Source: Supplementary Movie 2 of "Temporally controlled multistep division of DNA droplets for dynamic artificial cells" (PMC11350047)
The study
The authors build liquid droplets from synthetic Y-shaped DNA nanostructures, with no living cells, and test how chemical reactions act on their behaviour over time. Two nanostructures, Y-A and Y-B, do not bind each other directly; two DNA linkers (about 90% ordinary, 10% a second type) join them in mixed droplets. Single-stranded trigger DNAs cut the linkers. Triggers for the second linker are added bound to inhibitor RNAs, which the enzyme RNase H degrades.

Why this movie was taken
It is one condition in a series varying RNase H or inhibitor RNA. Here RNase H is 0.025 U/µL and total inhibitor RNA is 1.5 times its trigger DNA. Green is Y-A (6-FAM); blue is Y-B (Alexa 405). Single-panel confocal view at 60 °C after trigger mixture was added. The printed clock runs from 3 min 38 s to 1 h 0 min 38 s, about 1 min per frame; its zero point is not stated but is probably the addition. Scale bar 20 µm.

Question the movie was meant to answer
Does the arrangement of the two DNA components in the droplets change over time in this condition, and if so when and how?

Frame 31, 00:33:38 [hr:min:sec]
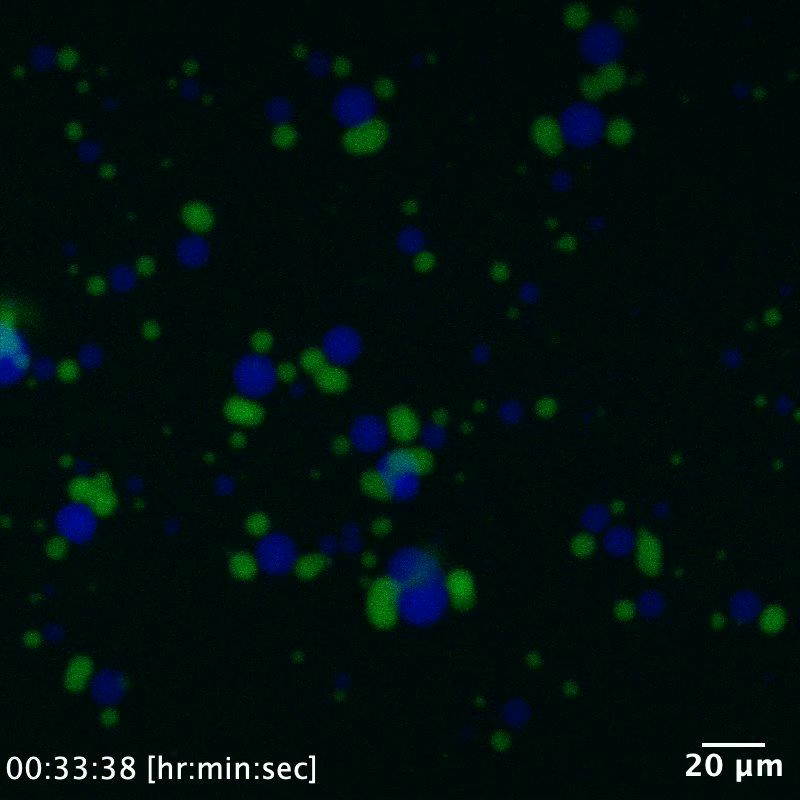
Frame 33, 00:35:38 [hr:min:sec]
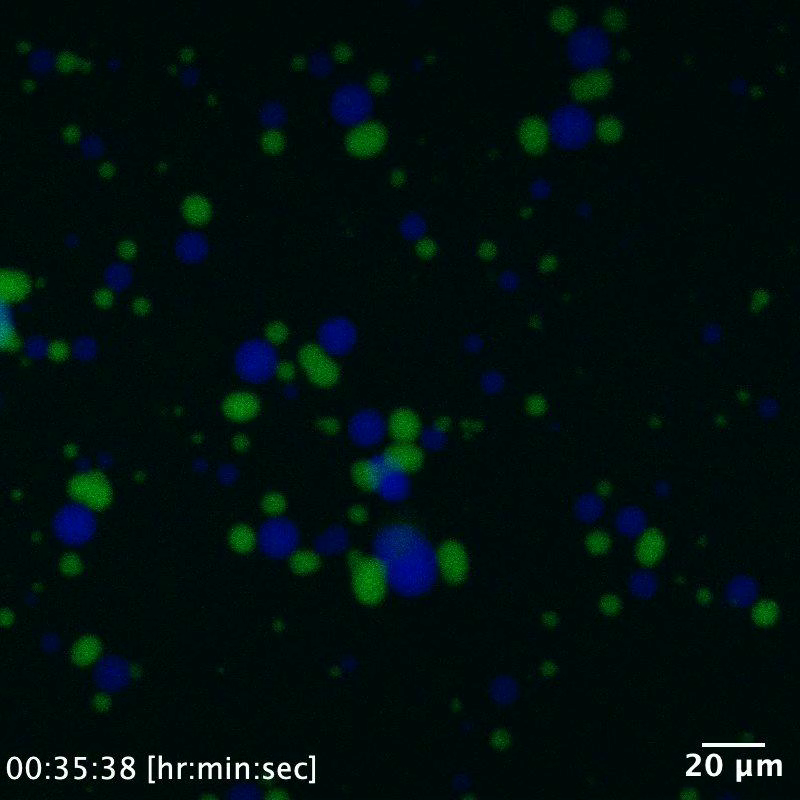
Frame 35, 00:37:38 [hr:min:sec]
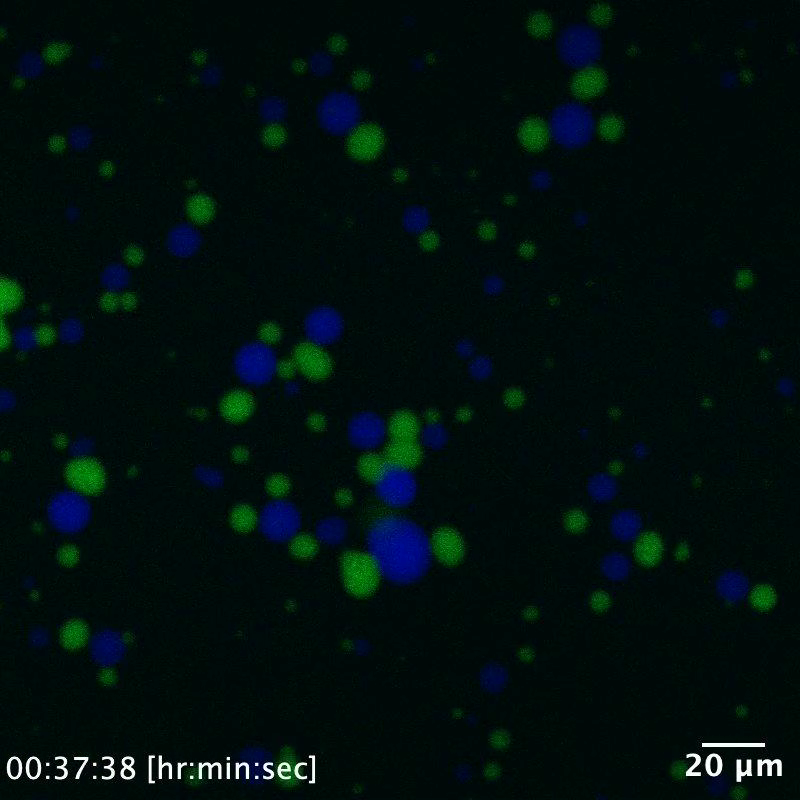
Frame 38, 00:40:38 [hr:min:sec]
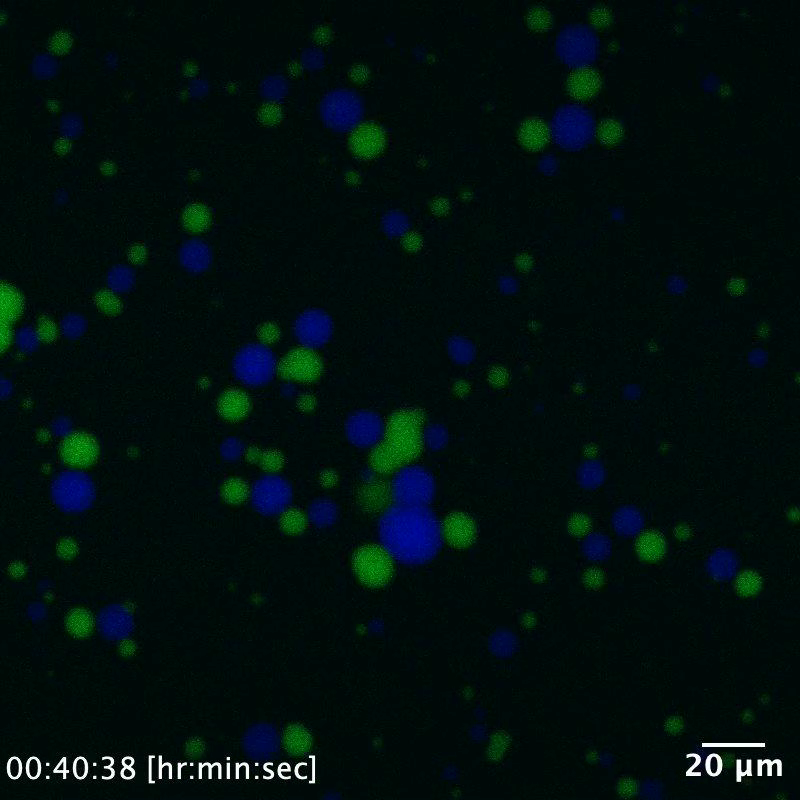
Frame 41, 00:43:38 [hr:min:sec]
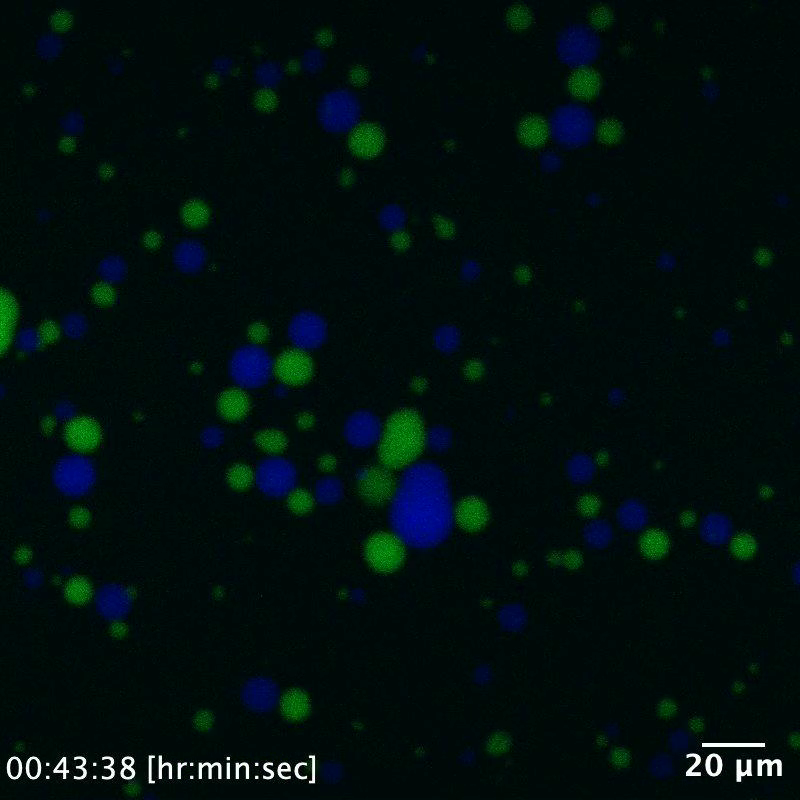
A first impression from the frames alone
Demixed Y-A and Y-B droplets remain stuck together long after the phases have separated. The frames show unlike droplets that are round and unmixed, yet travel and turn together. The notes measured about two thirds of the Y-A area within 1 µm of Y-B, and touching pairs rarely opened while gapped pairs often did. The background predicts that full linker cutting removes the only A/B bond, so a persistent attraction is unexplained. Inference: residual linker at the interface, or a generic weak adhesion of DNA liquids at 60 °C.

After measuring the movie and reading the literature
Divided DNA droplets mostly stay beside their partners
After mixed DNA droplets unmix, most of the unlike neighbours followed here (17 of 19 long-tracked pairs) were still side by side 20-30 minutes later while swinging around each other, although a few did part and what holds them is untested.

When linkers are cut, a mixed droplet separates into two DNA liquids. The question is whether the daughters then let go. In this movie most did not: of 19 long-tracked unlike pairs that began within 2.5 µm, 17 were still within 2.5 µm at the end of a 20-30 minute shared track, and 2 had parted to more than 7 µm. The list favours long tracks and pairs that had been close.

Nearness alone is weak evidence, since daughters are born together and the first reader's 'two thirds within 1 µm' depends on the mask. With half-maximum edges that fraction is below chance in 4 of 5 frames; with a generous mask it is 68-83% against 33-38%. Motion is more telling. Near unlike pairs keep their separation to 0.25 µm over five minutes while moving 2.2 µm around each other; unlike pairs 3-6 µm apart move 2.3 and 2.6 µm. Against this, outliers exist, some gapped like pairs are also anisotropic, and lubrication alone gives some anisotropy. A non-adhesive simulation with approximate drag leaves 5-34% unopened at 20 minutes. I infer a real attraction at about 80%. My one-step break counts (4 of 788 pair-minutes) miss slow openings, so I no longer claim that nothing parted late.

The pattern recurs in 3 of 3 two-colour movies, but only S3 offers an adequate gapped control.

The cause is untested: no linker signal and no linker-free mixture was available. Leftover linker is the best guess (about 50%). In S7, B droplets touching A-containing droplets fall from 7 of 9 to 1-2 of 7; in S6, A-B contacts far exceed chance while the earlier-released C is nearer to random. Against it, trigger exceeds linker about threefold, the model predicts the slow linker is gone, C-B contacts without a designed linker still exceed chance, and tracked contacts in S6 and S7 broke 0 times for every pair type. The rise of breaks with RNase H (1/880, 4/788, 7/364) is confounded. Generic DNA-liquid adhesion (about 30%) and simple slow separation of siblings (about 15%) remain open.

Fig. 4 of the source shows daughters beside each other without comment, and its pixel-based ratio can call touching droplets divided. The nearest paper opened, PMC11063173, treats wetting between DNA coacervates and cites earlier work on adhesion between DNA liquids. This is a new case of a known kind. Labelling the minor linker, or mixing linker-free A and B droplets at 60 °C, would decide the cause.

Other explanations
(a) Generic weak adhesion of DNA liquids (screened van der Waals, weak cross-hybridisation, cleaved-linker remnants), about 30%. For: C-B contacts in S6, 14 pair-minutes and 0 breaks, about 4 times random; persistence past modelled linker loss. Against: C contacts far fewer than A-B; B droplets leave in S7. Deciding test (linker-free A plus B) not available.
(b) No adhesion: sibling origin, slow diffusion and lubrication drag, about 15%. For: daughters are born together; lubrication resists opening and would itself give radial/tangential anisotropy; some pairs do part. Against: a Brownian null with approximate lubrication leaves 5-34% unopened at 20 min (0-2% without), against 17 of 19 near at the end. The two measures are not identical (first opening to 2 µm vs final gap), and the drag law may be too weak. My earlier 90% survival extrapolation is withdrawn because the break rule undercounts.
(c) Pinning to glass, <5%: pairs swing by micrometres.
(d) Optics or registration, <5%: gap varies with orientation by only 0.10-0.24 µm.

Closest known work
Nearest paper opened (excerpts): PMC11063173, engineered wetting, engulfment and fusion between two DNA coacervates; it says all-DNA droplets are used to study adhesion. Same: two unlike DNA liquids in contact. Different: no timed linker cutting or contact lifetimes in the excerpts.
PMC11289419 (excerpts opened): orthogonal immiscible RNA condensates; no contact lifetimes seen.
Jeon, Nguyen & Saleh 2020, J Phys Chem B, 'Sequence-controlled adhesion and microemulsification in a two-phase system of DNA liquid droplets': only the reference seen in a check, not opened, no PMC id; probably the closest.
PMC12232295: not opened, abstract opening only; interfacial protein controls coacervate wetting.
PMC11350047: source.
Left as new: measured persistence and pivoting motion of unlike DNA droplets after linker-cut demixing.

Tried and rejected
'Two thirds within 1 µm': threshold-dependent and below the null with half-maximum edges in 4 of 5 frames. Real dark slit: not supported by profiles. Chromatic shift: too small. Non-adhesive Brownian null: does not match, with an approximate drag law. 'No breaks after frame 45' and '90% survival': withdrawn, since stepwise openings were missed. C-pair break rates in S6/S7: 0 breaks for all types, uninformative. RNase H dependence: confounded.

